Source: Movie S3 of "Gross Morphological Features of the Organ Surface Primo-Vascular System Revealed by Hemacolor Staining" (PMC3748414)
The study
The authors collect thread-like tissue with nodes, which they call the primo-vascular system, from the surface of abdominal organs of male Sprague-Dawley rats, and examine its structure and cells with several stains and in live slices.

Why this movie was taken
It is one of two recordings of granules in live tissue, this one of a granule lying outside cells. A 200 µm vibratome slice was perfused with oxygenated Krebs solution at 30–33°C and filmed by light microscopy with differential interference contrast and a USB CCD camera. No stain, marker or drug was used, so the yellow colour is not a label. Single panel. Granules in this tissue are about 1 µm across; large granular cells (putative mast cells) are about 12–20 µm. No clock or scale bar; frame interval not stated.

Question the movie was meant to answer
What does an isolated granule in the live slice do over time, in position and appearance?

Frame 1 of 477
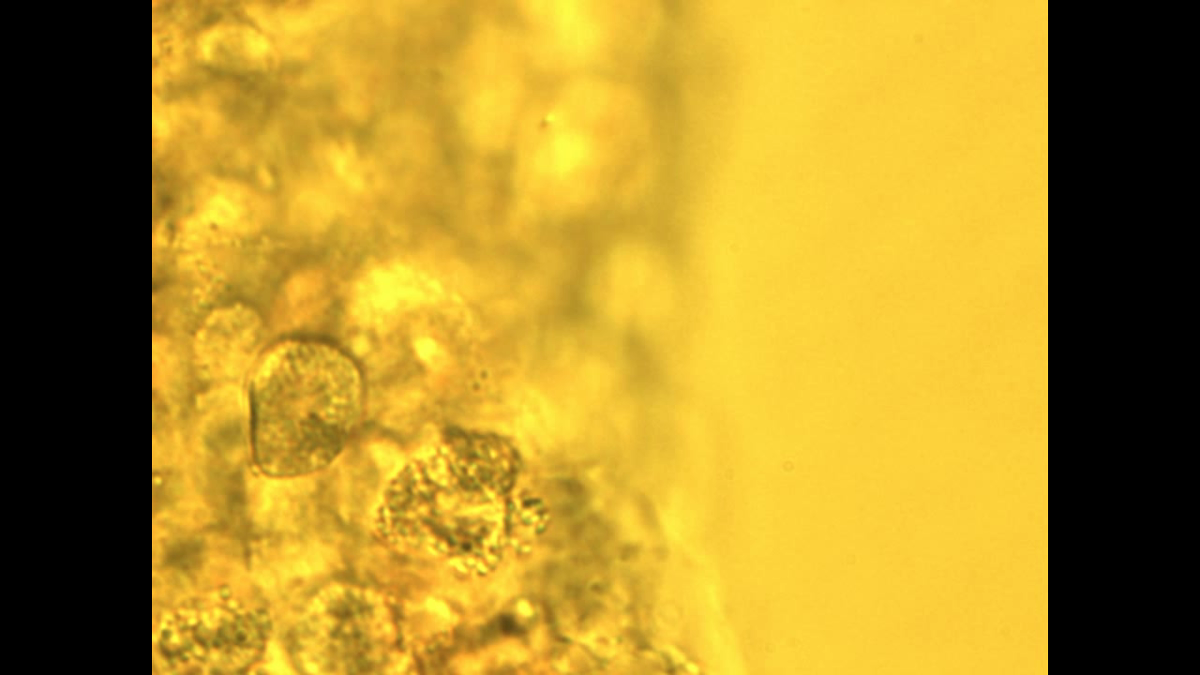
The tissue is a living slice of thread-like material from a rat's abdominal organ surface, kept alive in warm, oxygenated Krebs solution. Its most conspicuous residents are large granular cells, probably mast cells. In other tissues, mast cells pack histamine and proteases onto a heparin-rich matrix in granules about 1 µm wide. When IgE receptors, certain peptides or injury raise calcium, the granules fuse with the plasma membrane or each other, and a stable, membraneless matrix particle can persist outside (PMC13010460).

The slice holds cells in different states. One cell keeps a smooth, continuous boundary around finely granular contents, so its membrane looks intact. Its neighbour nearer the cut edge has a ragged outline of coarse, separate granules, with a small cluster protruding from its side, which suggests degranulation or rupture. A third coarse-granuled cell lies deeper in the slice, partly outside the field. Slicing damage could explain the ragged states, and one frame cannot show when they arose. Two dark specks of granule size lie close together in the gap beyond the ragged cell and are candidates for the free granule.

The movie asks what such a granule does alone. A passive 1 µm particle should jitter by Brownian motion, drift with perfusion, or stay tethered to matrix; directed travel or a lasting change in appearance would need another explanation.

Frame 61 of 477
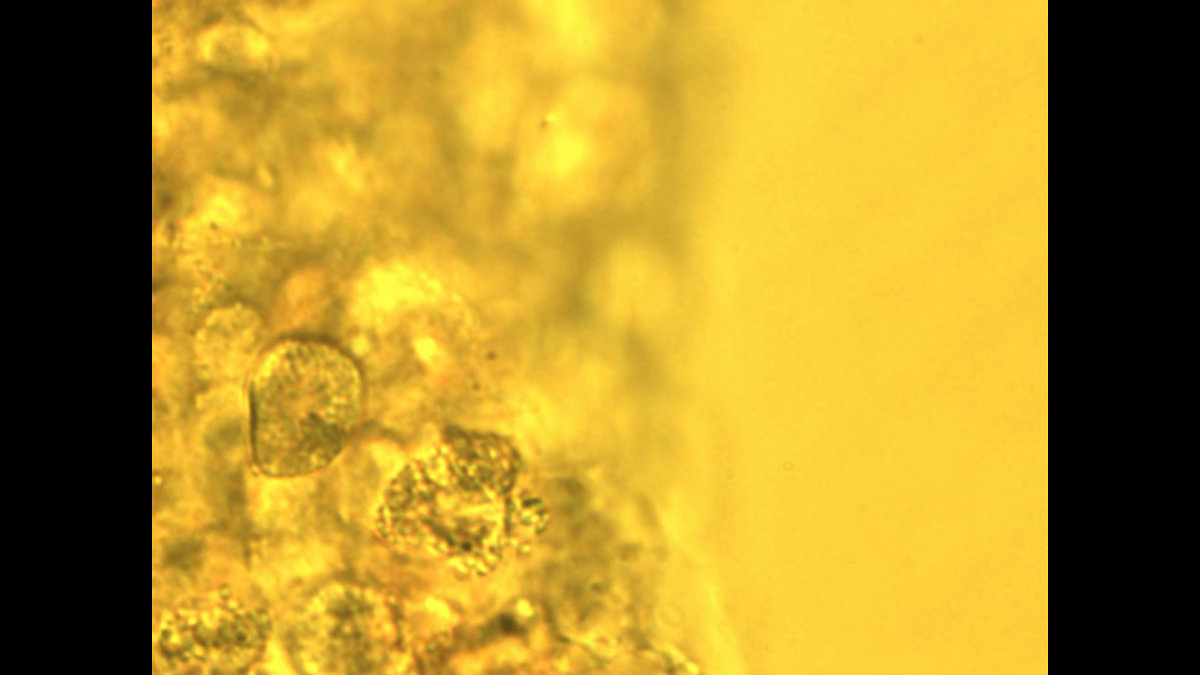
One small particle in the gap between cells is free to move, and it has separated from a close neighbour. At first the two dark specks lay about an eighth of the intact cell's width apart. The free one stepped away from the ragged cell and inward, swung across toward the slice's free edge in the second quarter of the interval, then gave back part of that sideways run before stepping farther from the ragged cell. The other speck, equally dark, did not move measurably, and neither did the cells, so the slice did not drift.

The net travel is about a sixth of the intact cell's width, roughly 2–3.5 µm if that cell is 12–20 µm across. A free 1 µm particle in warm saline would diffuse that far within several seconds, so thermal motion is probably sufficient, although the frame interval is unknown. The early reversals also suit a random walk. Local flow remains possible; the fixed speck may be tethered or lodged in tissue.

The ragged cell still holds its protruding cluster and releases nothing visible, so the particle's origin stays unproven.

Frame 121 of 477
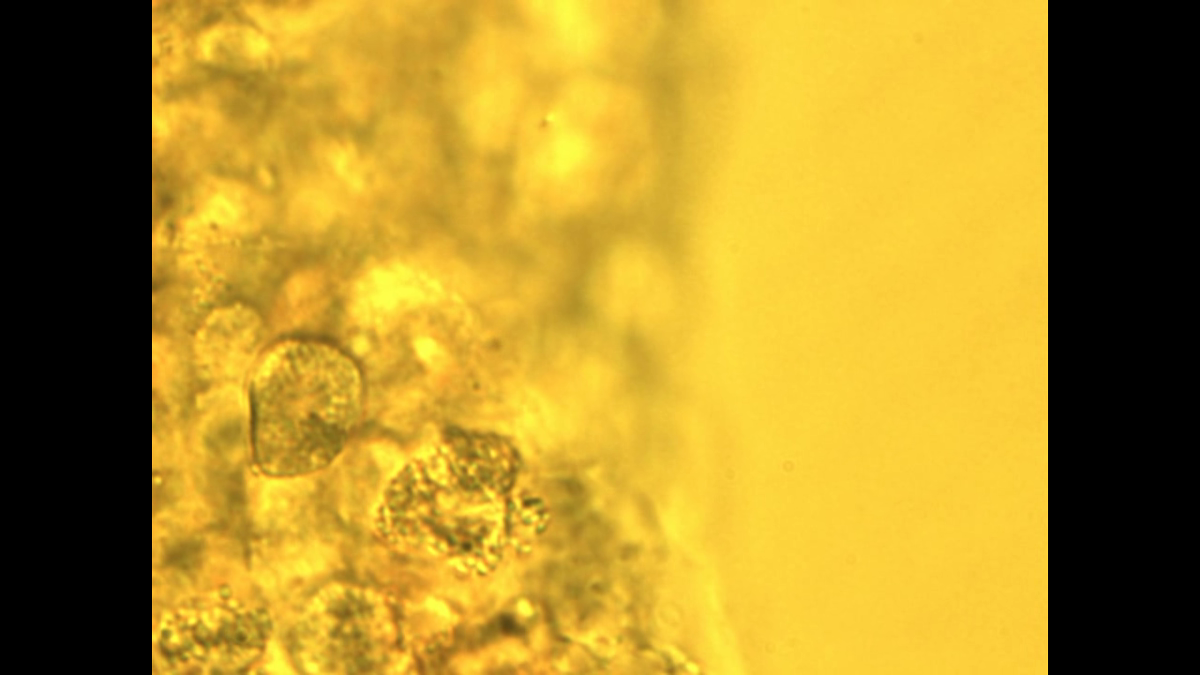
The free particle keeps wandering through the gap between cells and spends much of this interval out of focus. It slips inward by nearly a tenth of the intact cell's width, lingers as a broad, pale smudge through the middle, then steps back toward the slice's edge and darkens partly again. Its net shift is about a tenth of a cell width, perhaps 1–2 µm, mostly away from the ragged cell. Its individual steps are no smaller than before, so the shorter net travel comes from doubling back and not from stronger drag. That suits Brownian motion better than steady perfusion, though two successive shifts away from the same cell leave a weak local current possible. The mid-interval fade already reverses in part, which suggests movement in depth and not dissolution.

The second speck stays put, so it is probably lodged. The intact and ragged cells hold their granules, but the third, deeper granular cell does not stay static: two granule-sized spots inside it change contrast abruptly, one about a quarter of the way through and one about three quarters through. Single granules may have fused, swollen, ruptured or been rearranged. Nothing visibly leaves the cell.

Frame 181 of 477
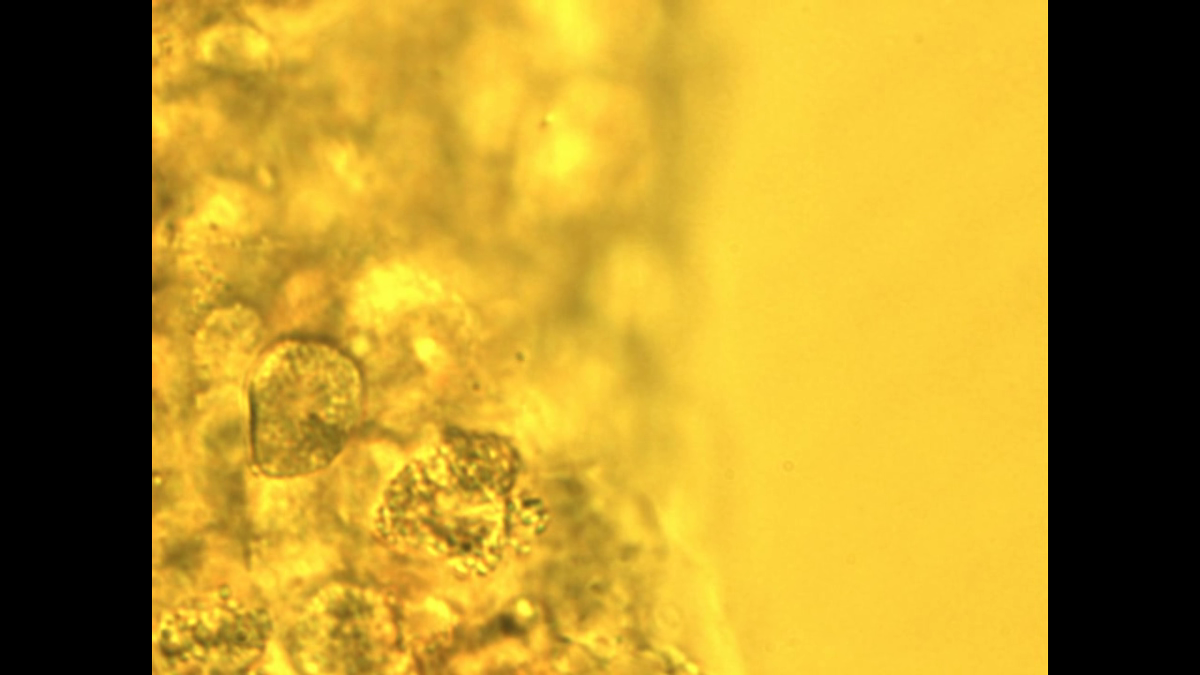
The free particle now travels sideways through the gap toward the slice's free edge, dipping slightly back toward the level of the ragged cell. It covers nearly a quarter of the intact cell's width, roughly 3–5 µm, its largest net shift so far, but not at an even pace. It stays almost in place for the first quarter, runs outward, hesitates while out of focus, runs again, then stalls.

The downward turn weakens the idea of a current pushing it away from the ragged cell. The sideways run leaves a slow outflow toward the bath possible, but its pauses fit Brownian motion, and random walks also produce such runs.

Midway the particle nearly vanishes as a small body with a bright centre, then returns dark and sharp. Its earlier fade was broad and pale, so it has probably now crossed to the other side of the focal plane. The second speck and the neighbouring cells hold their positions, so the slice is not moving.

Neither the intact nor the ragged cell shows release. In the third, deeper granular cell another granule-sized spot switches contrast late in the interval, between two successive images, and stays changed. That could be granule fusion, rupture or rearrangement; nothing visibly escapes.

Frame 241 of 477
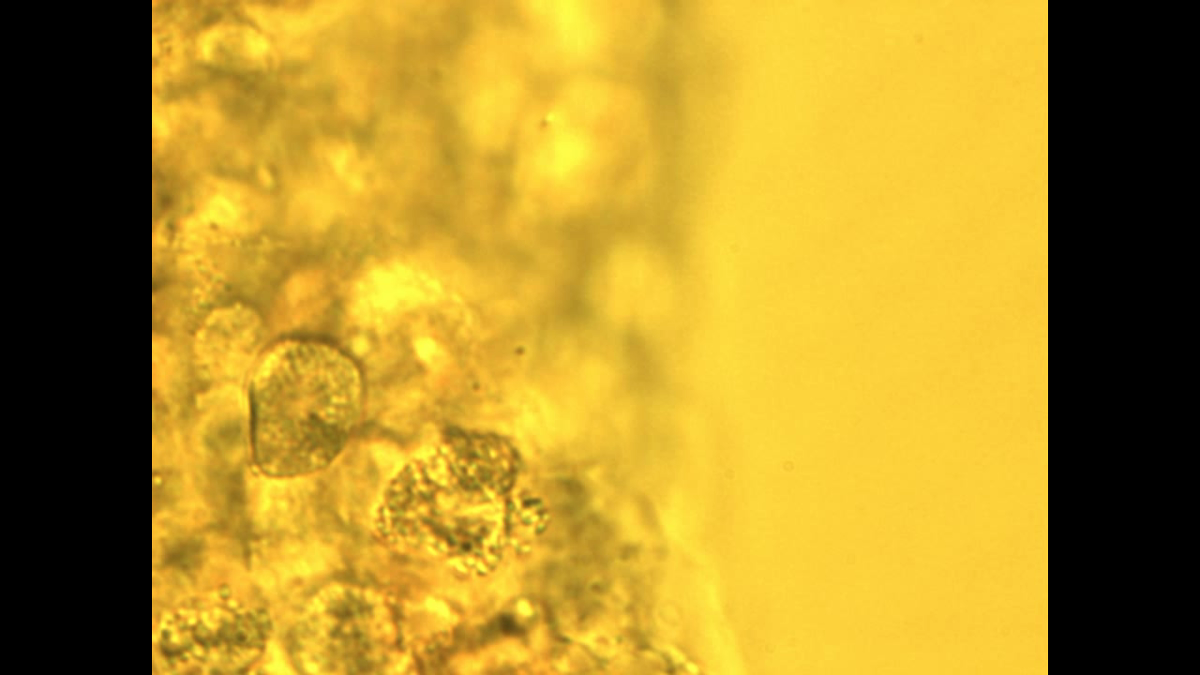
The free particle stops advancing toward the slice's edge and doubles back, which weakens the slow-outflow idea raised in the last interval. It first edges away from the ragged cell, slips inward by roughly a tenth of the intact cell's width (about 1–2 µm) near the middle of the interval, then returns outward. It finishes less than a tenth of a cell width from where it began, slightly farther from the ragged cell.

A steady current should not reverse it this way, so the earlier run was probably a chance stretch of Brownian motion. Loose confinement by matrix fibres could also turn it back, and variable local flow is not excluded.

The particle fades early and then becomes dark and distinct again, probably another excursion in depth, with no lasting sign of swelling or dissolving. The lagging speck remains fixed, and neither granular cell shows new release.

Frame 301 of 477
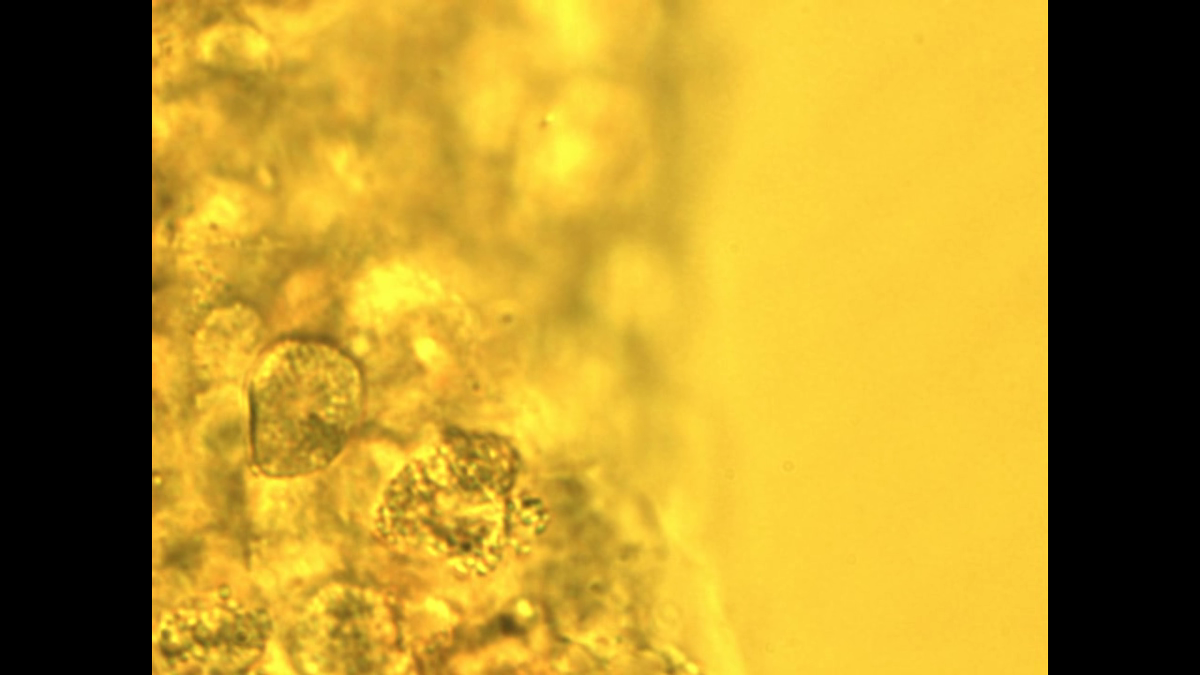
The free particle breaks out of the small area where it doubled back and makes its largest net shift so far, farther from the ragged cell and slightly inward from the slice's edge. It covers about a third of the intact cell's width, roughly 3.5–6 µm. It moves quickly at first, makes little headway in the middle, runs on again, steps back toward the ragged cell late in the interval, then resumes its outward and inward travel at the end.

This makes the loose confinement suggested earlier less likely, or requires a roomier space between matrix fibres. Thermal motion in a fluid-filled gap still explains the stop-and-go track, including its backward and sideways steps. But most of its net travel is now away from the ragged cell, so a weak drift along the gap, not out to the bath, remains possible.

The particle is palest during its late backward step, as a broad smudge, and is darkening again by the end though still soft. It has probably left the focal plane and begun to return, which argues against dissolution. The second speck and both neighbouring granular cells stay unchanged, so tissue movement or fresh degranulation there did not drive this shift.

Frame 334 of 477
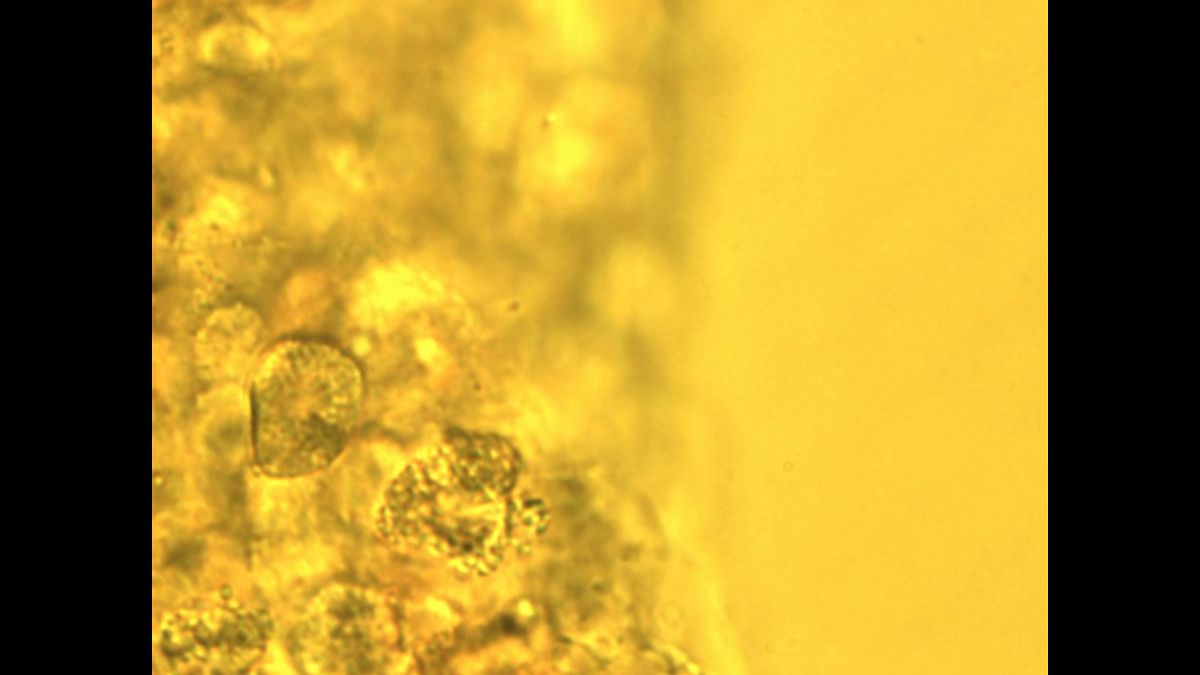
The free particle returns to focus dark and compact, so its paling at the end of the last interval was probably an excursion in depth. This return argues against dissolution, and it fits a mast-cell granule whose insoluble matrix persists in saline, although any durable 1 µm particle would look the same.

The particle first slips inward by about a tenth of the intact cell's width and hesitates. It then turns back toward the slice's edge and makes its clearest step farther from the ragged cell, before nearly stopping. It ends about an eighth of a cell width from its start, roughly 1.5–2.5 µm. That reversal and the movement in depth favour Brownian motion in a fluid-filled gap. Its net travel is again away from the ragged cell, so a weak drift along the gap remains possible.

The lagging speck and both granular cells hold still, with no visible new release.

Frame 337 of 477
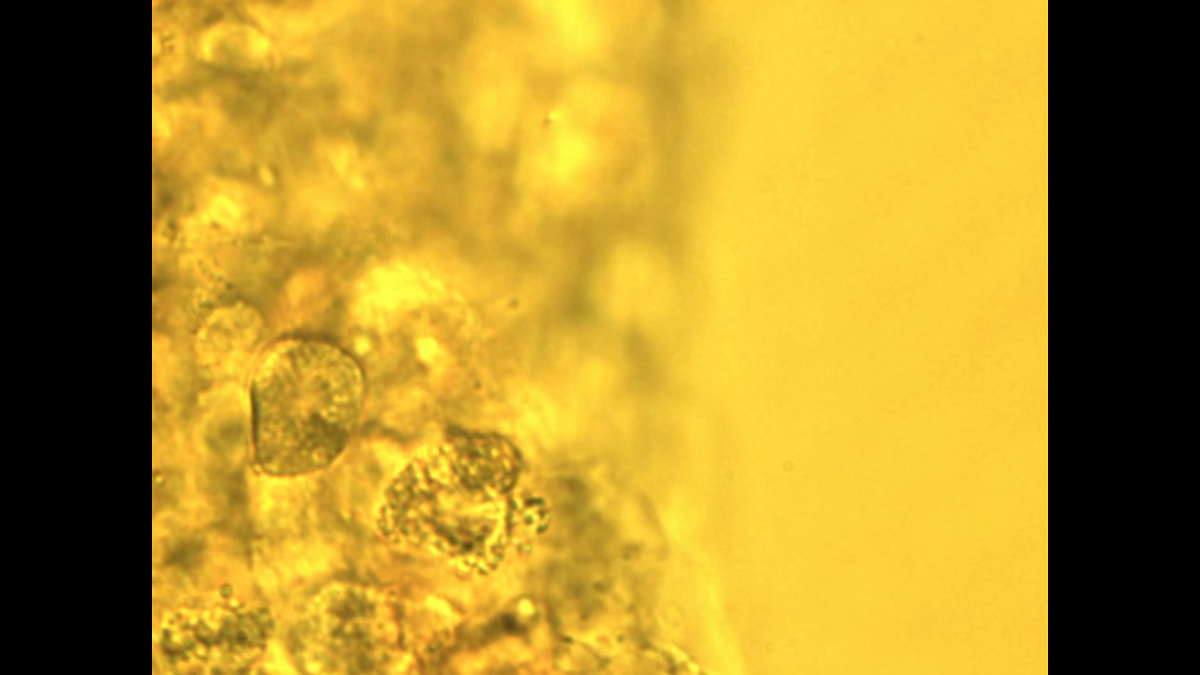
The free particle makes no clear move of its own in this very short interval. It shifts by only a few hundredths of the intact cell's width, in the same direction as the intact cell, the ragged cell and the fixed lagging speck, all of which edge together late in the interval. That shared step is probably a small nudge of the slice or a focus adjustment, since fine texture inside both granular cells also changes slightly. It should be subtracted from the particle's track and not counted as further drift away from the ragged cell.

The particle stays compact and only slightly fainter, which gives no evidence of dissolution. The intact cell keeps its continuous outline and the ragged cell its protruding cluster, so the altered texture probably reflects a slightly different optical plane, not new granule release. This interval does not help separate Brownian motion from weak local flow.

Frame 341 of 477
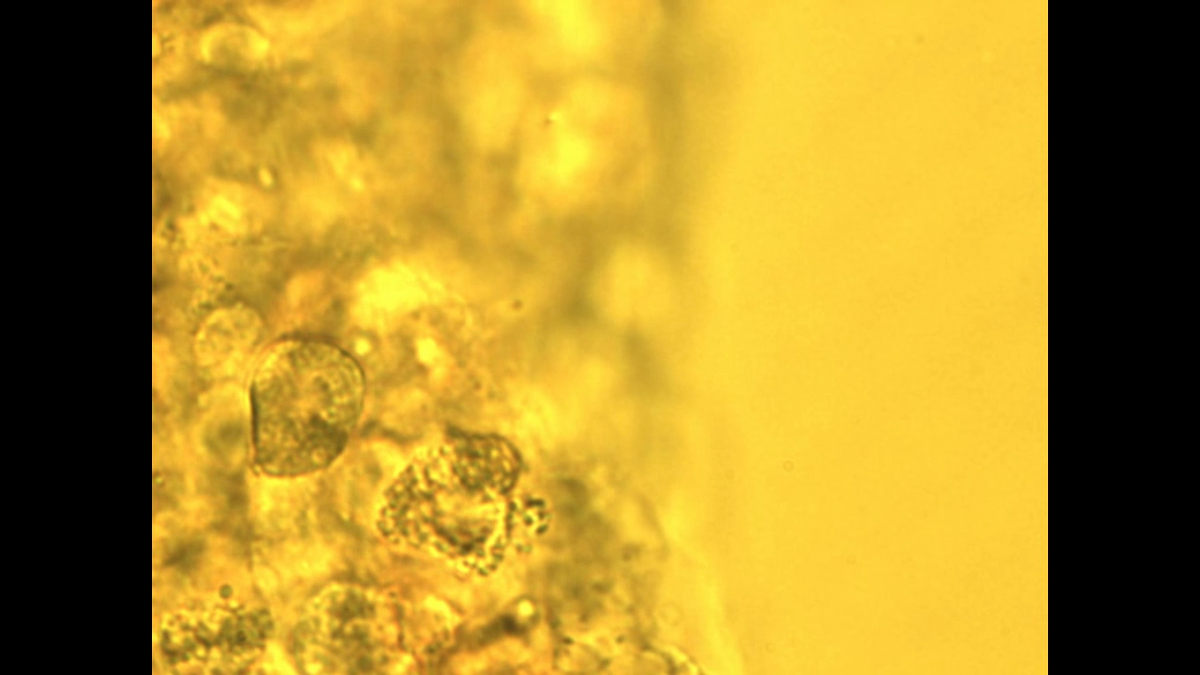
The free particle takes a small step of its own toward the slice's edge, while both granular cells keep essentially the same sideways position. The step is only about 3–4% of the intact cell's width, perhaps half a micrometre, close to the limit of what can be resolved here. Thermal kicks could move a 1 µm body in saline that far within a fraction of a second, so Brownian motion is probably enough. Such a short step cannot exclude weak local flow, and it runs outward rather than farther from the ragged cell, so it adds nothing to the suggested drift along the gap.

The particle remains compact, with no lasting swelling or dissolution. The change in fine texture that began in the last interval deepens in the intact, ragged and deeper granular cells together. All three are probably passing further into a different optical plane, because degranulation would not be expected to strike every cell at once. The intact cell's boundary is continuous and nothing leaves it, and the ragged cell keeps its protruding cluster.

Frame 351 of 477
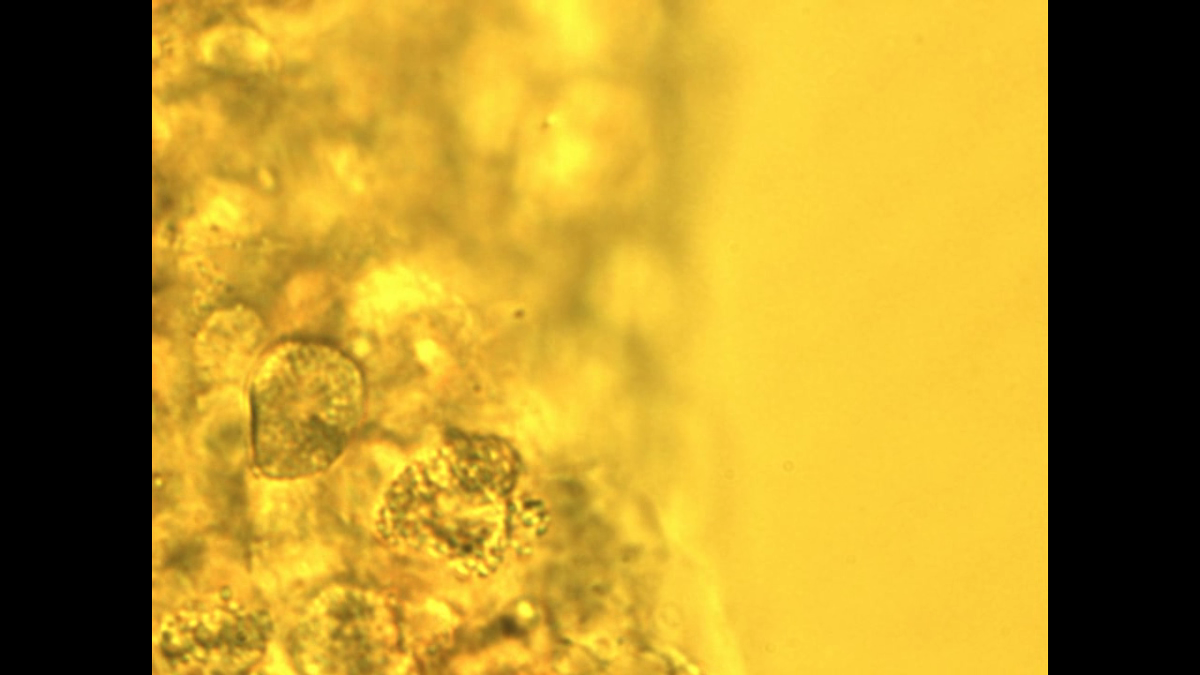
The free particle turns back toward the ragged granular cell, which weakens the idea of a steady drift along the gap away from it. Most of the shift comes in the first half of the interval. After allowing for a slight shared movement of the slice at the end, the particle has covered a little under a tenth of the intact cell's width, roughly 1–1.5 µm. A reversal of this size suits Brownian motion, though variable local flow could also produce it.

The granular cells depart furthest from their earlier appearance around the middle of the interval, then regain most of it by the end, in the intact, ragged and deeper cells alike. The change that began in the last two intervals was therefore a brief excursion of the slice or the focus in depth, now largely reversed, and not degranulation. The particle ends dark and compact, so there is still no sign of dissolution. Neither neighbouring granular cell visibly sheds granules.

